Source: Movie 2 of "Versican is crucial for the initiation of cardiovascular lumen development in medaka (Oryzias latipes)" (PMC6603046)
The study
The authors screened ENU-mutagenised medaka (Oryzias latipes), whose transparent embryos develop outside the mother, for defects in embryonic cardiovascular development. They compare embryos of one recessive mutant line with wild-type (WT) siblings and look for the gene responsible.

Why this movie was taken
It is a WT reference, a live recording of the cardiovascular system of one WT embryo at 85 hours post-fertilization (hpf), to set beside a mutant movie of the same age. No fluorescent marker or treatment is mentioned for it; it appears to be transmitted-light colour video, so the colours are not reporters. It is a single panel. The first frame is a low-magnification view of the embryo and the last a much closer view, so the magnification or field changes during the movie. No clock, label or scale bar is visible in the two frames seen; frame interval, playback speed and scale are not stated.

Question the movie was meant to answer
What do the heart and circulation of a WT embryo look like at this age, and what movement, if any, can be seen in them?

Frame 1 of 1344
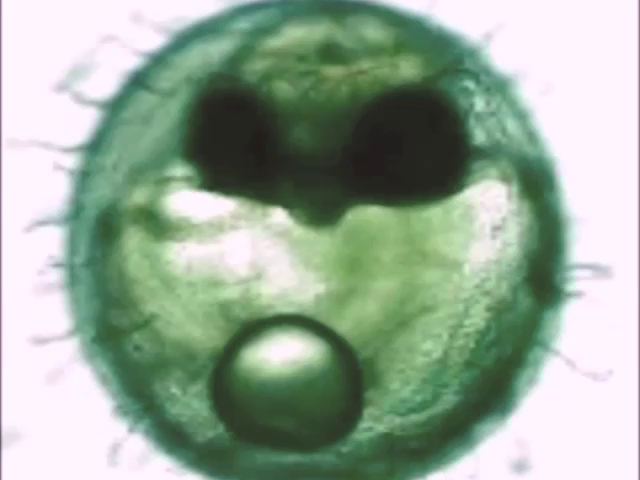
This is a wild-type medaka embryo still inside its chorion, whose hair-like filaments project from the shell. The head faces us: the retinas are heavily pigmented, the brain lies between and above the eyes, and the translucent yolk sphere fills the space below, carrying a large oil droplet as lipid reserve.

In medaka of this age, the heart is a looping tube under the head, resting on the yolk. From other work, its atrium collects blood from veins that spread over the yolk, chiefly the paired ducts of Cuvier and the median vitelline vein, and passes it to the ventricle. The ventricle pumps it through the bulbus arteriosus and the arch arteries to head and trunk. Myocardial contraction drives the flow, and the flow in turn helps shape chambers, valves and vessels.

The movie sets a normal standard for heartbeat and blood movement against which the recessive mutant can be judged. Here the embryo looks well formed, with no obvious gross swelling around the head. A small dark projection where head meets yolk, between the eyes, could be the snout or tissue near the heart; I cannot tell which. Neither chambers nor blood cells are resolved, and a single still cannot show beating or flow.

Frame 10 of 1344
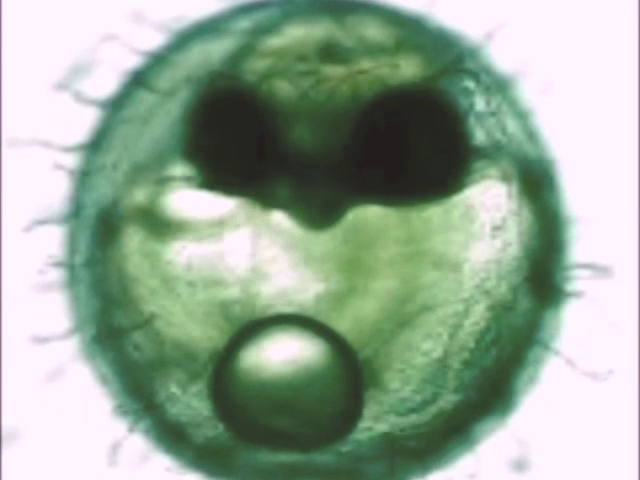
The heart is probably beating where the head meets the yolk. The small projection between the eyes changes shape: its blunt tip draws back slightly and one flank smooths out, then it bulges a little further over the yolk with a rounder outline. The eyes, oil droplet and chorion hold their positions, so neither a whole-embryo twitch nor drift explains this. A heart chamber emptying and refilling as its myocardium contracts and relaxes would push its wall in and out this way. Which chamber it is, and whether this is a full cycle, cannot be told from so short a stretch.

Blood is also circulating. Fine grains, probably red blood cells, stream along narrow bands on the yolk while the yolk texture between the bands stays put. One band rises from the oil droplet, one runs beneath the nearer eye, and a third makes a hairpin loop over the opposite side of the yolk. All three converge on the flank of the projection and their grains shift toward it. They are probably the median yolk vein and the paired ducts of Cuvier, which favours heart over snout and places its venous end at this flank.

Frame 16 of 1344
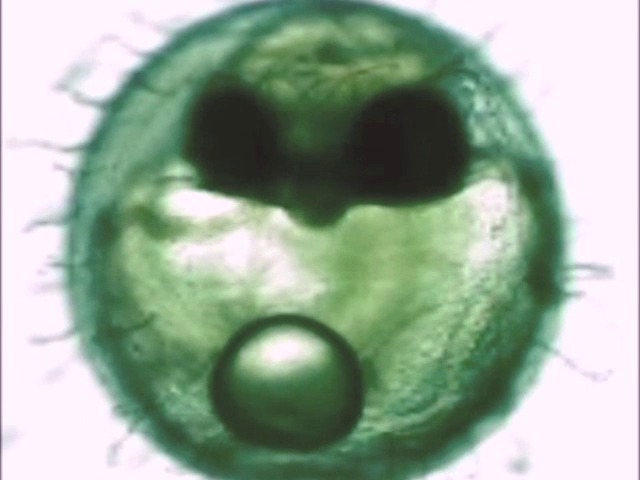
The heart wall reverses direction again, which strengthens the case for a rhythmic beat. The projection between the eyes keeps its full, rounded bulge over the yolk at first. Its tip then draws back slightly and becomes blunter, with one flank steepening while the opposite one fills out into a small shoulder. The eyes and oil droplet stay in place throughout, so the movement belongs to this tissue.

Coming after the earlier retraction and bulge, this second retraction is what repeated contraction and refilling would produce. The uneven change in outline probably reflects one part of the looped heart shortening as a neighbouring part fills, or the tube twisting as it contracts. The chambers overlap in this dark silhouette, so I cannot assign the phases to atrium or ventricle, and the unknown frame interval rules out a heart rate. Blood cells keep streaming through the yolk veins toward the flank, so the wall movement goes with real venous return to the heart.

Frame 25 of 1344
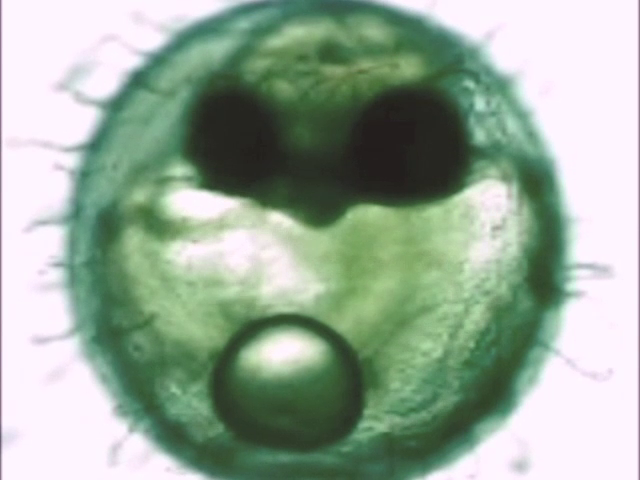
The heart probably finishes one contraction and starts the next filling. At first the flank that had steepened keeps its sharp step above the yolk while the tip slowly draws back. The step then disappears within a few frames, leaving a smooth slope from the neighbouring eye down to the tip. At the end the tip begins to push out over the yolk again, and the tissue just above the still-smooth flank turns slightly paler. The eyes and oil droplet again stay still.

The same flank smoothed out earlier, so its return to that shape fits a repeating contraction cycle better than a single twitch. Relaxing myocardium refilling with blood could push this wall outward, but a neighbouring chamber contracting and rotating the loop would look similar in silhouette. The late paling beside a bulging tip hints that blood leaves one part of the loop as another fills. Blood cells continue along the yolk veins toward this flank, which supports venous filling here, although I cannot yet name the chambers.

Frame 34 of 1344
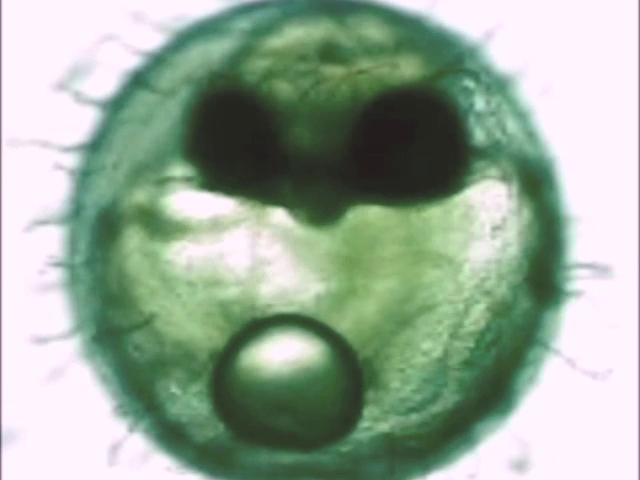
The heart probably completes another cycle of wall movement, because the flank that had just smoothed out draws in again. The tip first bulges slightly further over the yolk while this flank begins to pull inward. The tip then returns to about its earlier level and becomes rounder, and the flank ends as a steep step with bright yolk exposed beside it. The opposite flank, the eyes and the oil droplet barely move.

The same side has now gone from steep to smooth and back to steep, which a repeating heartbeat explains better than isolated twitches. The inward pull probably reflects myocardium on that side shortening and emptying its chamber. The brief bulge at the tip could be blood filling the adjoining part of the loop, or the loop tilting as it contracts, and this silhouette cannot separate the two. Because the yolk veins deliver their blood cells to the flank side, the flank is probably nearer the atrium and the tip further downstream. The movie so far supports both beating and venous flow.

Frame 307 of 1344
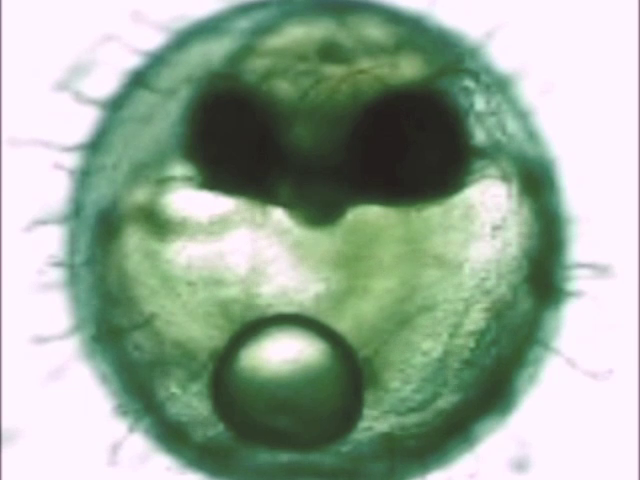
The heart is still beating with a regular, ordered cycle, about 16 frames long throughout. Its flank lies smooth with a shallow tip, then draws in steeply as the tip bulges over the yolk, passes through an intermediate shape and smooths again, while the eyes and oil droplet hold still. The flank's inward pull and the tip's bulge nearly coincide, as expected if one part of the loop contracts and pushes blood into its neighbour, although twisting of the tube could look the same. With playback speed unknown this gives no heart rate.

Blood returns to this heart through the yolk veins in pulses. Near the heart the cells move more than twice as far per picture just after the tip has bulged as when the flank is smooth and full, and no reversal is detected. Far out in the hairpin loop the flow is nearly steady. On average the cells advance about half an eye's width per beat. A refilling atrium drawing blood in, then resisting it once full, would give this rhythm close to the heart. Some specks between the veins stay fixed and are probably yolk surface structures rather than blood.

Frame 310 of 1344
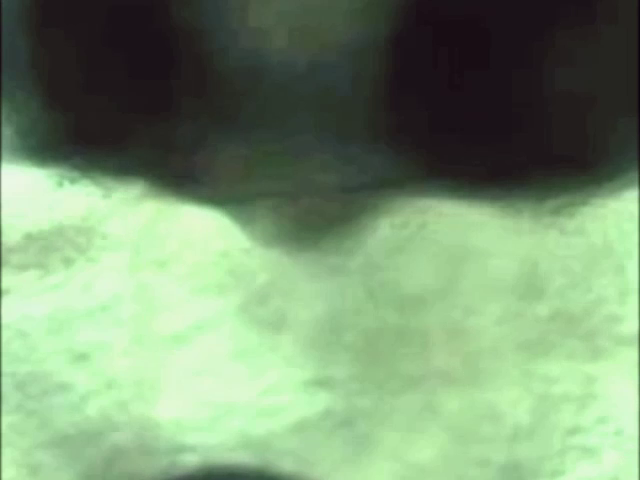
The recording cuts to a closer view of the same region, so the sudden difference is a change of magnification and exposure, not an enlargement of the heart or a new phase of its beat. The beating projection still hangs between the eyes over the yolk, with the oil droplet just entering view below. It now looks like a blunt wedge, paler than the pigmented eyes and blurred at its tip, as expected of thin, unpigmented tissue rather than retina.

A faint shadow continues from the tip onto the yolk. In medaka the venous end of the heart lies on the yolk in front of the head, so this could be thin-walled atrium or the inflow region, but out-of-focus yolk texture would look similar. Motion in step with the beat would favour heart. No chamber boundary or blood cell is resolved, and this short stretch after the cut shows neither contraction nor flow.

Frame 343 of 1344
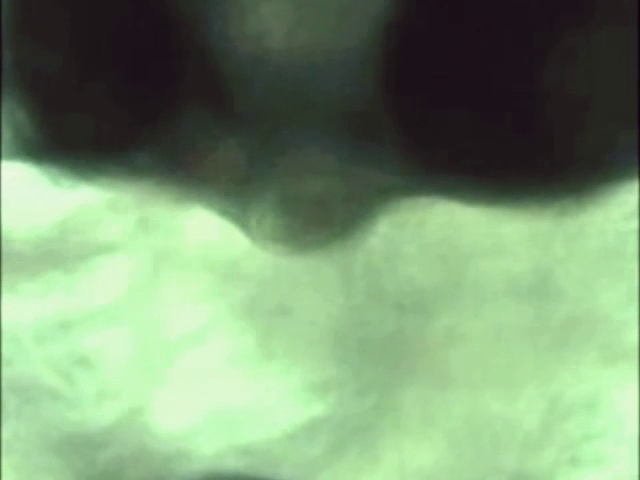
The heart completes two more beats, and this closer view suggests blood passing between two parts of the loop. Twice the smooth flank draws in sharply while the tip swells over the yolk, then the notch fills more gradually and the tip recedes. As the flank draws in, the tissue just above it turns paler and the tip looks darker; both changes reverse as the flank refills. Less blood in the light path on one side and more on the other would explain this, so a chamber emptying into its neighbour is now more likely than twisting alone, though overlapping walls could contribute.

If so, the flank is probably atrium and the tip ventricle. Blood cells in the yolk veins support this order, because they stream over the yolk to the flank, which must therefore be the inflow end. The cycle again takes about 16 frames, so the rhythm looks steady. By the end, a refocused tip shows a paler rim around a darker core, perhaps wall around blood. The faint shadow on the yolk does not clearly pulse, which gives no support to its being heart. No cells can be followed inside the heart itself.

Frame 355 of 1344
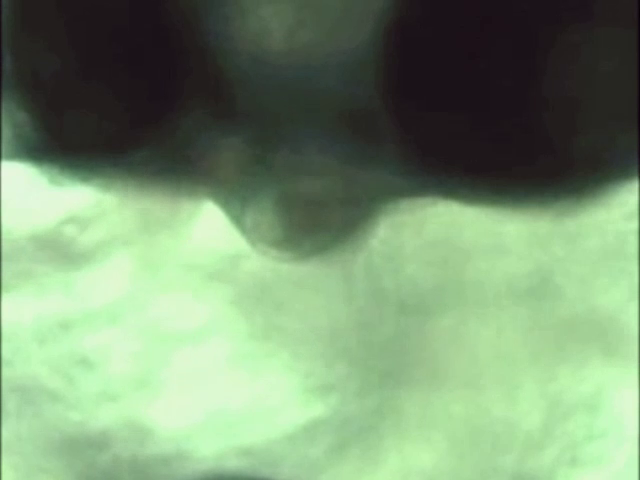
The heart goes through most of one beat, and blood now seems to leave the flank before the tip, which supports reading the flank as atrium and the tip as ventricle. At first the flank tissue pales abruptly while the tip deepens over the yolk and its core darkens, taking on a blood-like tint, probably from haemoglobin. This fits atrial contraction filling the ventricle.

The core then fades and narrows, its edge pulling away from the flank side, while the flank tissue gradually darkens again. Ventricular contraction during atrial refilling would produce this reciprocal change, although rotation of the loop may contribute.

The outer outline recedes only slightly as the core shrinks, leaving a broad translucent rim bounded by a fine line. The rim I took for heart wall could therefore include fluid-filled pericardial space as well as thickening myocardium. Blood movement between chambers is now well supported. Cells still stream to the atrium over the yolk, but none can be followed inside the heart and the outflow is not visible.

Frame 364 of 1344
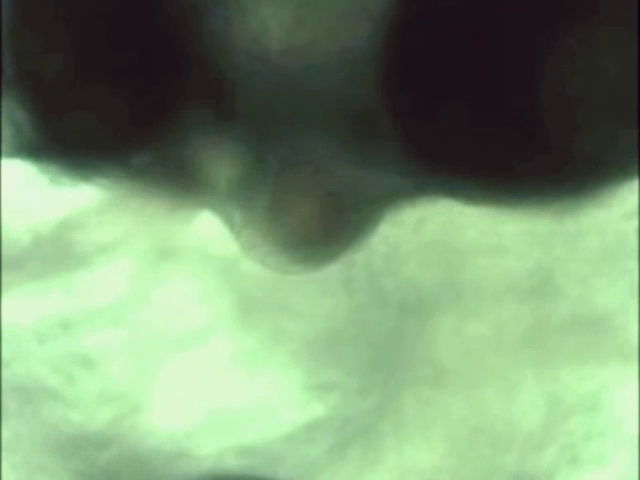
The atrium probably finishes refilling and then contracts, sending the next load of blood into the ventricle. At first the ventricular core stays small and set back from the flank, as in a ventricle that has just emptied. The flank tissue meanwhile takes on a faint blood-like tint and its outline fills into a smooth slope, which fits venous blood collecting in a relaxed atrium. The flank then pales abruptly and its notch returns, while the tip swells over the yolk and its core becomes broader and more strongly tinted.

Gradual filling followed by rapid transfer repeats the previous beat and strengthens the atrium-to-ventricle reading, since rotation alone would not readily exchange the tint between the two sites. The translucent rim on the flank side narrows as the core expands. Myocardium thinning as it stretches would do this, but so would a chamber expanding into pericardial fluid. Blood cells inside the heart, valves and outflow remain unresolved.

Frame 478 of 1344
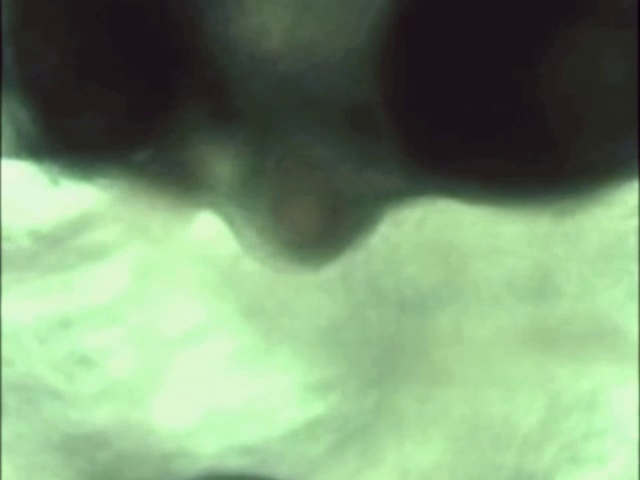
The heart keeps the same two-step pump going without visible fatigue or change of pattern. When the flank tissue, probably atrium, pales, the presumed ventricle at the tip is swollen around a blood-tinted core. The core then narrows away from the flank, and the flank regains its tint and smooth slope before the next transfer. Beats follow this order about 16 frames apart, and the filled state resembles that at the previous frame, so rhythm and stroke look steady.

Venous return can be read directly from the yolk veins. Their cells approach the heart about twice as fast while the atrium is pale and starting to refill as in the last part of the cycle, when it is full, and no reversal is detected. The flank becomes most tinted after the core has already shrunk. Inflow into a relaxing atrium explains this lag more readily than blood falling back from the ventricle, though some backflow between chambers is still possible because no valve is visible. The translucent zone beside the core again widens as the core shrinks, and cardiac jelly, the matrix inside young heart walls, is another candidate besides myocardium and pericardial fluid.

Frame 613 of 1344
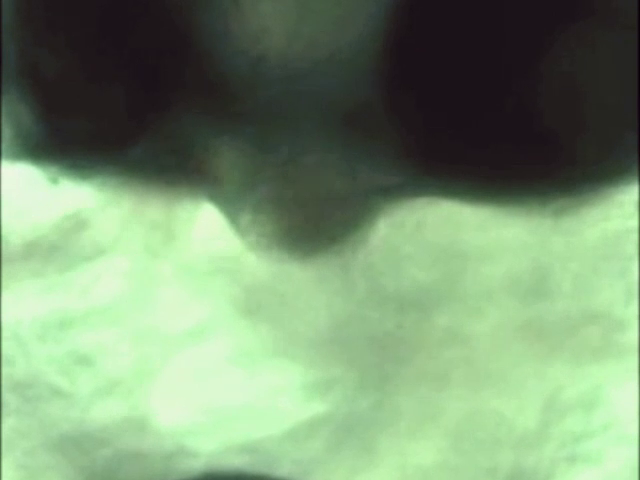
The heart is still running the same atrium-to-ventricle sequence, with no skipped beat. The presumed ventricle swells at the tip as the flank, probably atrium, pales and draws in. The ventricular core then shrinks away from the flank over several frames, and the next atrial transfer follows at the same interval of about 16 frames. The present frame catches the ventricle just past its fullest, so its tip sits slightly higher than before because of phase, not a weaker stroke. Blood cells keep arriving along the yolk veins, again fastest just after the atrium has emptied.

Atrial refilling seems to have two steps: the flank tissue darkens while the ventricle is still shrinking, but its notch fills out only late, just before the abrupt emptying. Venous blood probably collects in the relaxing atrium until it stretches the outer wall.

A granular patch shows on the ventricle's flank side near the end. It could be wall texture coming into focus or blood cells, but nothing in it can be tracked. Valves and outflow remain unseen.

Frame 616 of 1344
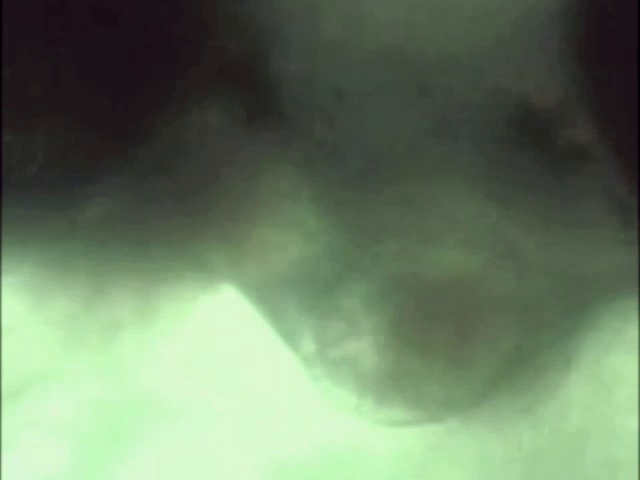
The recording cuts to a still closer view, so the heart's sudden enlargement is optical; no part of a beat can be followed across the cut. The presumed ventricle contains a rounded, blood-tinted core, while the flank tissue, probably atrium, is only moderately pale and its notch is open. This combination matches the earlier state a few frames after atrial emptying, when the ventricle has begun to contract and the atrium to refill, so this is probably a partly emptied ventricle rather than a full one.

The core does not reach the outer outline. A pale, granular zone separates them on the flank side, and a fine curved line bounds the tip. That line could be the thin pericardial wall, overlying epithelium or the ventricle's own surface, so some of the outline I called heart wall may be a covering pushed outward as the ventricle fills.

The granular patch survives the change of view, making it more likely a real structure. Myocardial wall or cells lining the pericardium are possible, but blood cells cannot be excluded until something is seen to move. Valves and outflow remain unresolved.

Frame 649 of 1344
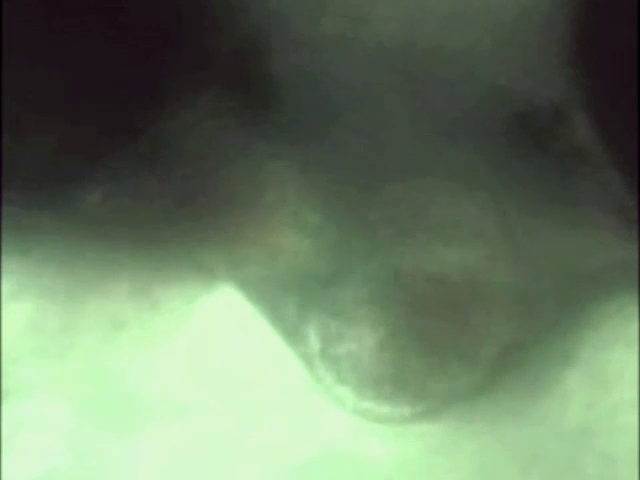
The heart completes two more beats about 16 frames apart, and the closer view suggests the ventricular wall deforming around its blood. Each time the presumed atrium pales abruptly to a bright round spot, the ventricle swells and its tinted core broadens. The core then shrinks over several frames as the atrium regains its tint and its outer notch fills. The interval ends partway through emptying, close to the phase at which it began.

The granular patch spreads into a thin band along the ventricle's flank at filling and gathers into a thicker, rounded mass during emptying. That behaviour fits ventricular wall, myocardium perhaps with cardiac jelly, better than blood cells, which should leave with the core. A bright curved line at its edge moves with the patch and separates from the outer outline as the ventricle shrinks, so it is more likely the ventricle's surface than a pericardial covering. Valves and outflow remain unseen.

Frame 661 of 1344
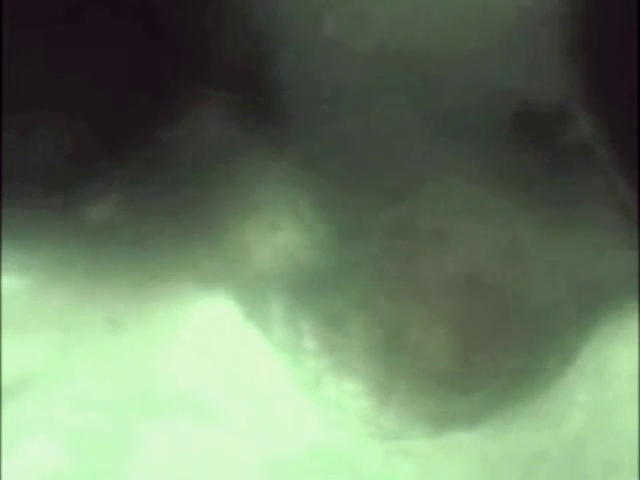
The heart finishes emptying its presumed ventricle, then refills it with one rapid atrial contraction. The ventricular core first shrinks to a small, tinted patch while the atrium darkens, gains a blood-like tint and fills its outer notch. Within about two frames the atrium then pales to a bright spot, the notch reopens and the ventricle swells over the yolk with a much broader core. It stays near full to the end, probably the brief interval before its own contraction, although repeated frames could exaggerate the hold.

The ventricle expands downward and away from the atrium, as expected if blood enters from the atrial side and stretches the relaxed far wall, though tilting of the loop may add to the shift. The granular wall again thins from a rounded mass to a flank band, and its bright edge merges with the outer outline, probably because the filled ventricle presses against its covering. Some tint remains even at the smallest size, suggesting incomplete emptying or overlapping blood-filled tissue. Valves and outflow remain unseen.

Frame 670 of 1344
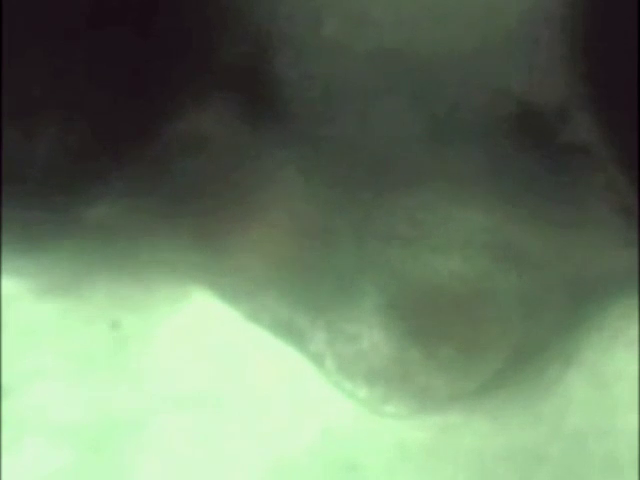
The ventricle now contracts, pushing blood out while the atrium refills, so the brief full state before this was probably the pause before ventricular systole. Its broad tinted core narrows within a few frames to a smaller patch. On the atrial side the granular wall thickens from a flank band to a rounded mass, while on the far side a faint curved edge emerges inside the outer outline. Both sides seem to draw in around the blood, which fits shortening, thickening myocardium better than tilting of the loop alone, though cardiac jelly may add to the bulk.

The atrium's tint appears first on the side away from the ventricle, then spreads across the bright spot as it fades. That fits venous inflow better than backflow, although no valve is visible. The outer notch fills only at the end, again after the tint returns. The ventricle's blood must leave by an outflow tract hidden in the darker tissue above, and no individual cells can be followed.

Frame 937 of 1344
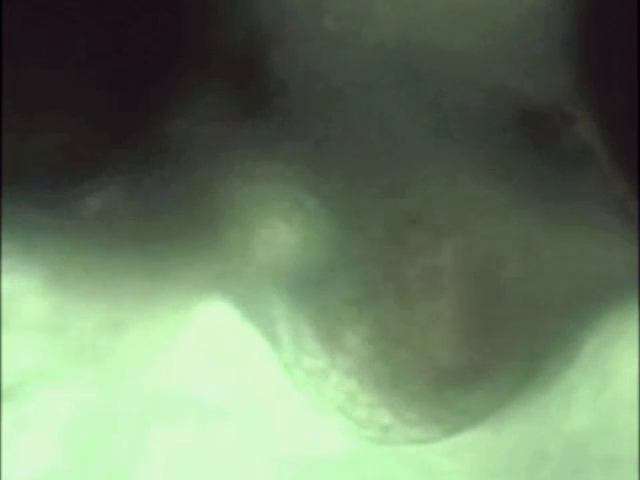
The heart keeps the same cycle over many further beats. The presumed atrium empties about every 16 frames without a skipped beat, and the ventricle still fills abruptly and empties over several frames through the same excursion, so neither rhythm nor stroke declines.

Just before the present full state, the atrium has already paled and the ventricular core is already broad while the outer notch is still smooth; the notch opens only afterwards, about a quarter of a cycle late. It also stays open through much of ventricular emptying, after the atrium has begun to regain tint. I earlier read this outline as the atrial wall, but its lag at both ends suggests a pericardial or epithelial covering that follows the chambers' volume changes. The notch also lies where the yolk veins reach the heart, and the yolk margin beside it changes brightness late in the same cycle, so blood pooling in the inflow behind a full atrium is another explanation. During contraction, the ventricle's bright edge separates from the covering, probably across pericardial fluid.

At fullest stretch the granular wall shows a fine mesh, perhaps the outlines of myocardial or surface cells, though focus and compression limit that reading. Valves, outflow and individual blood cells in the heart remain unseen.

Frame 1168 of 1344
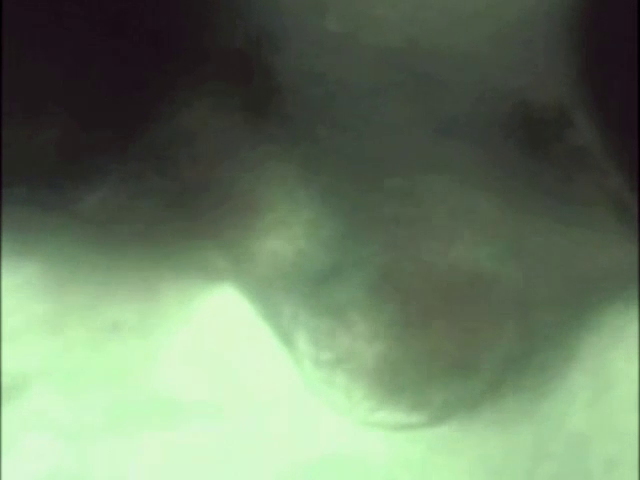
The heart keeps its steady two-chamber cycle, with no visible loss of rhythm or stroke many beats later. The presumed ventricle still refills about every 17 frames, and its full and emptied sizes resemble the earlier ones. Its tip now sits a little higher because contraction has just begun: the tinted core is narrowing, while the presumed atrium is still mostly pale, with tint just returning on its far side.

As the ventricle empties, a pale zone with a curved outline shows around much of the core, including the side toward the head. A wall shortening and thickening around its lumen would look like this, so roughly concentric contraction now seems likelier than one flank folding in, though cardiac jelly or overlapping outflow tissue could contribute.

The granular mesh gathers into a similar patch at the same phase of successive beats, as fixed wall tissue would and passing blood cells would not. Valves, outflow and individual blood cells remain unseen.

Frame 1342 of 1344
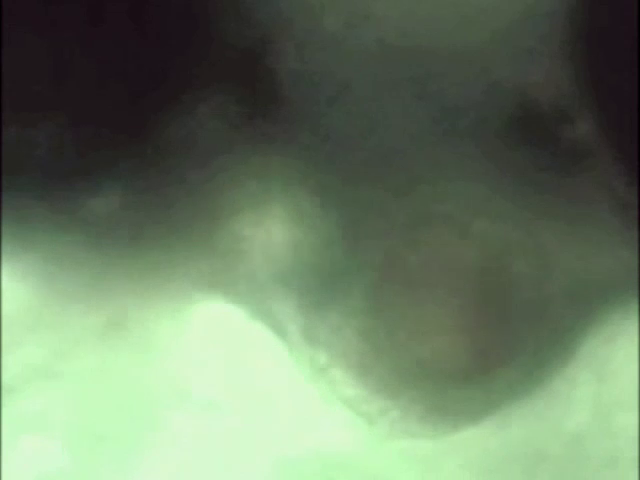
The heart ends the recording still pumping in the same order, with its presumed ventricle freshly filled. The last beats keep the interval of about 16 frames. The ventricular core narrows over several frames while the presumed atrium regains a clear blood-like tint. The atrium then pales to a bright spot within a few frames as the core broadens and the tip pushes over the yolk. The notch beside the atrium is only starting to open now, so the outline there again lags behind the chambers.

When the ventricle is smallest, pale arcs surround its core, including on the far and yolk sides, which strengthens the case for concentric shortening and thickening of its wall. At filling, the granular wall is once more stretched into a thin band.

Overall, this wild-type embryo shows a steady, sequential two-chamber beat, and the exchange of tint supports blood moving from atrium to ventricle. The two wider views also showed blood cells returning to the atrial side through the yolk veins. Valve function, outflow, arterial flow and absolute heart rate are not shown.

